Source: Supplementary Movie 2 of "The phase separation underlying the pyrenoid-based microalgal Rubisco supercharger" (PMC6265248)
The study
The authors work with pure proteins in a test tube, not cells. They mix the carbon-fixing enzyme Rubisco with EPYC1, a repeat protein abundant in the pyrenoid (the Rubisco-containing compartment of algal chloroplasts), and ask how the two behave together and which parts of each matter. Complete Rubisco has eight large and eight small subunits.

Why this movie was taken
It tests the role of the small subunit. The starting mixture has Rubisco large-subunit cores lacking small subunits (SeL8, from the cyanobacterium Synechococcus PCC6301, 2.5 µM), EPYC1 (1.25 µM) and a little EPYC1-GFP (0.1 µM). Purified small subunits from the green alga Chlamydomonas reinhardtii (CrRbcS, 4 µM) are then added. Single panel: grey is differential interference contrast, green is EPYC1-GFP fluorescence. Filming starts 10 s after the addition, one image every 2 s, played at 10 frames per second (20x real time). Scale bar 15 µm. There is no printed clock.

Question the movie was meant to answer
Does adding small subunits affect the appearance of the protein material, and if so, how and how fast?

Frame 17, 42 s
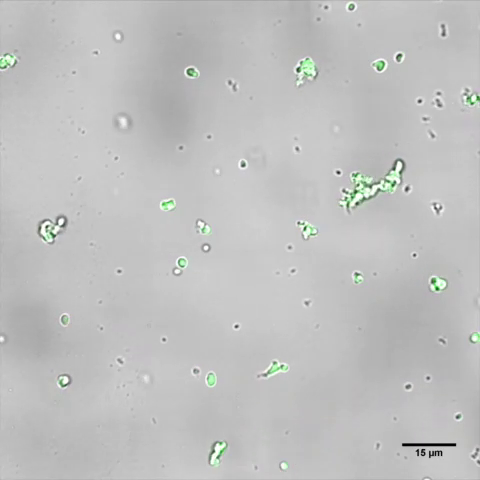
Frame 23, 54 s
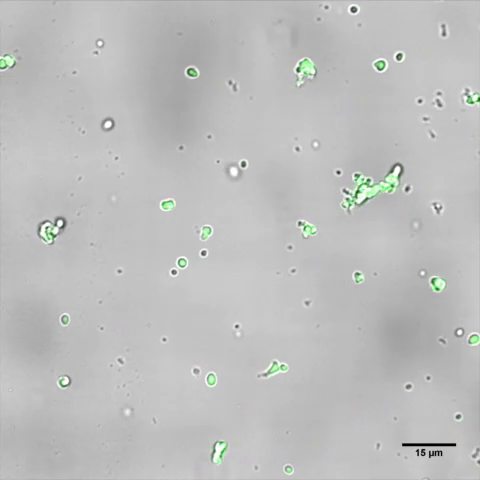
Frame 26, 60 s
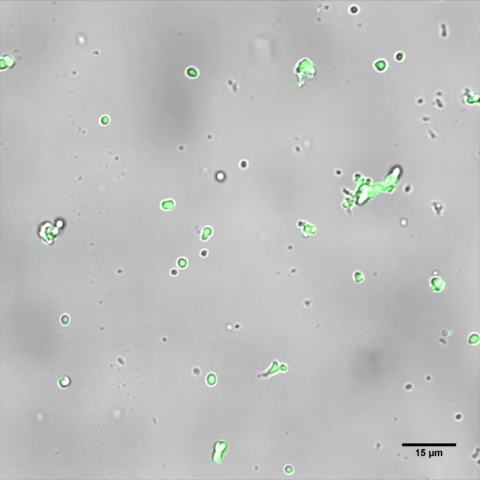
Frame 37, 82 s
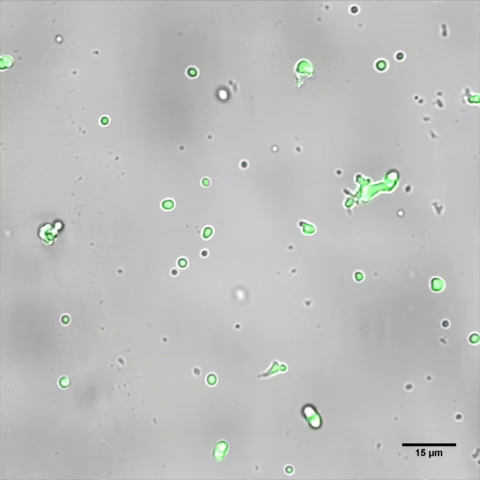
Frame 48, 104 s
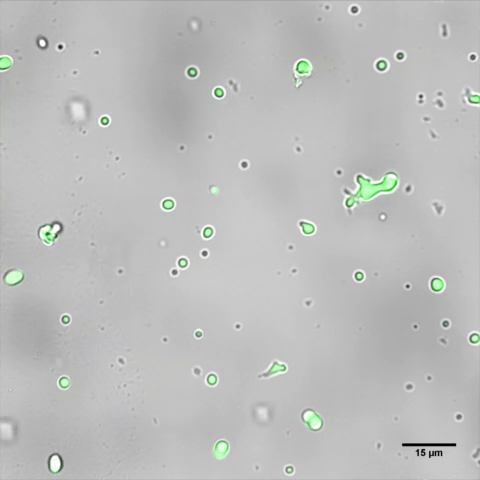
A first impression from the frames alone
Fading of droplets seems to follow time on the glass, not size alone, suggesting slow wetting and flattening. Seen: the small droplet that lands left of the network near 38 s starts as a sharp dark core with EPYC1-GFP, then becomes a broader, greyer, signal-free disc. The larger droplet right of the upper cluster also dims and greys after about 140 s. Nearby droplets that landed near 90-94 s and 108 s stay crisp and GFP-positive to 174 s, although the second is smaller than the fading droplet. A uniform focus shift, the explanation in the notes, should not spare a smaller, later droplet in the same area. Inference: droplets spread on the glass, drop below the fluorescence plane and lose contrast. Slow loss of protein or a tilted focal plane could also contribute.

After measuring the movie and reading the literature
Droplet fading not tied to time on glass
Some small protein droplets do turn greyer and less green late in the film, but droplets that landed later lose green just as much, much of the loss appears in one frame where the video is refreshed, and most debris already on the glass loses contrast too, so a slow flattening on the glass is not shown.

When Rubisco small subunits are added, clumps of Rubisco cores and EPYC1 round up into liquid droplets, and droplets keep settling on the glass. The first reader saw early droplets turn grey and lose green EPYC1-GFP while later ones stayed crisp, and suggested slow wetting and flattening.

What could not be tested comes first. There is no height information, no uncompressed data and no movie without small subunits. My landing-time regression also missed a planted age-dependent fade, so it cannot exclude one.

The fading itself is there. The droplet landing at about 38 s ends paler, slightly broader and without visible GFP; the one right of the upper cluster loses over two fifths of its GFP. The contrast with late arrivals mostly fails. All 3 late droplets with measurable green lose it, by 25, 33 and 57%, against 35% for the named older one. Size-matched early and late droplets lose 26 and 33% (n=10). In DIC, 17 of 19 early and 2 of 4 late droplets fade. That leans towards the reader, but the two late ones that fade do so most strongly, and landing time shows no relation overall (n=23).

The time course is distorted. The small droplet's green is constant for frames 19-30 and gone at frame 31. In 9 of 13 fading green droplets, at least half the late loss falls in the one frame 60->61. Whole-field refreshes occur there, and Movie 1 has the same 30-frame rhythm; I infer compression keyframes. Compression is not the whole story: all 12 droplets measurable between refreshes also lose green gradually, and the step at frame 31 goes both ways. Part of the later step may therefore be real change shown late.

Specks without green, already on the glass, also fade in 31 of 39 cases, mostly on the right. Tilted focus drift would explain this, though these specks could be spreading themselves. Green loss follows size, with large bodies holding or gaining. Bleaching or loss of protein could add to it.

Flattening would be ordinary in any case. The source paper measures it for EPYC1-Rubisco droplets, continuing wetting of bare glass is known for another condensate, and EPYC1 sticks readily to coverslips. The figures of this experiment stop at 120 s and do not show the named droplets. The dependence on time on the glass is not supported; raw images with z-stacks would settle it.

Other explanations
1) Slow wetting and flattening on glass (about 20% as a main contributor; some wetting is likely). For: cores of the early droplets broaden; 17 of 19 early against 2 of 4 late droplets fade in DIC, including the two named late ones that hold; Movie 1 material covers the glass; the source paper shows flattening of these droplets. Against: 3 of 3 late landers lose GFP; the largest DIC fades are in late landers; no relation to landing time (n=23); ring growth is similar in old and new droplets. Untested: height. Low power (planted fade missed).
2) Bleaching (about 10% as main cause). For: 13 of 15 green droplets lose GFP, 12 of 12 gradually between refreshes. Against: large bodies hold or gain (437,284; the network), though continued recruitment could hide bleaching; fast EPYC1-GFP exchange is reported.
3) Real loss of protein to larger bodies or bulk (about 10%). For: the network gains GFP as small droplets lose it; slow loss. Against: measured outlines do not shrink. Untested: total GFP budget, since the display clips.
4) Landing history (clumps early, finished droplets late): confounded with landing time, not separable.

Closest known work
Nearest: PMC10586374 (opened, passages): Laf1-based droplets on bare glass have low contact angles that keep falling beyond 10 min to complete wetting. Same process as proposed; different protein and measured in 3D. PMC6265248 (opened, source): same EPYC1-Rubisco droplets flatten on coverslips, static z-stacks. PMC9825591 (opened, passages): EPYC1 adsorbs or aggregates unusually readily on coverslips; no droplet time course. PMC11145189 (opened, passages): condensate spreading on glass and passivation. PMC13481261 (opened by keyword): nothing relevant in the passages returned. Nothing demonstrated here is new beyond these; a landing-time effect in this system would have been, but is not shown.

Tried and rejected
Landing-time regression with size and position (no landing effect, but it misses a planted fade: weak). Focus change uniform over the field as sole cause: rejected, left and right specks differ. Compression as sole cause: rejected, gradual GFP loss in 12 of 12 between refreshes and mixed sign at frame 31. Bleaching alone: disfavoured, large bodies hold or gain. After the refresh only (frames 61-65 to 79-83), later landers lose MORE GFP (rho -0.55, p=0.03), opposite to the claim but one of several windows. Between frames 35 and 57 DIC darkness rises in 12 of 19 droplets (13 with a 0-2% margin not counted as fading), as irregular bodies round up, so longer DIC windows mix rounding with fading. Automatic tracking in Movie 1 was not attempted.

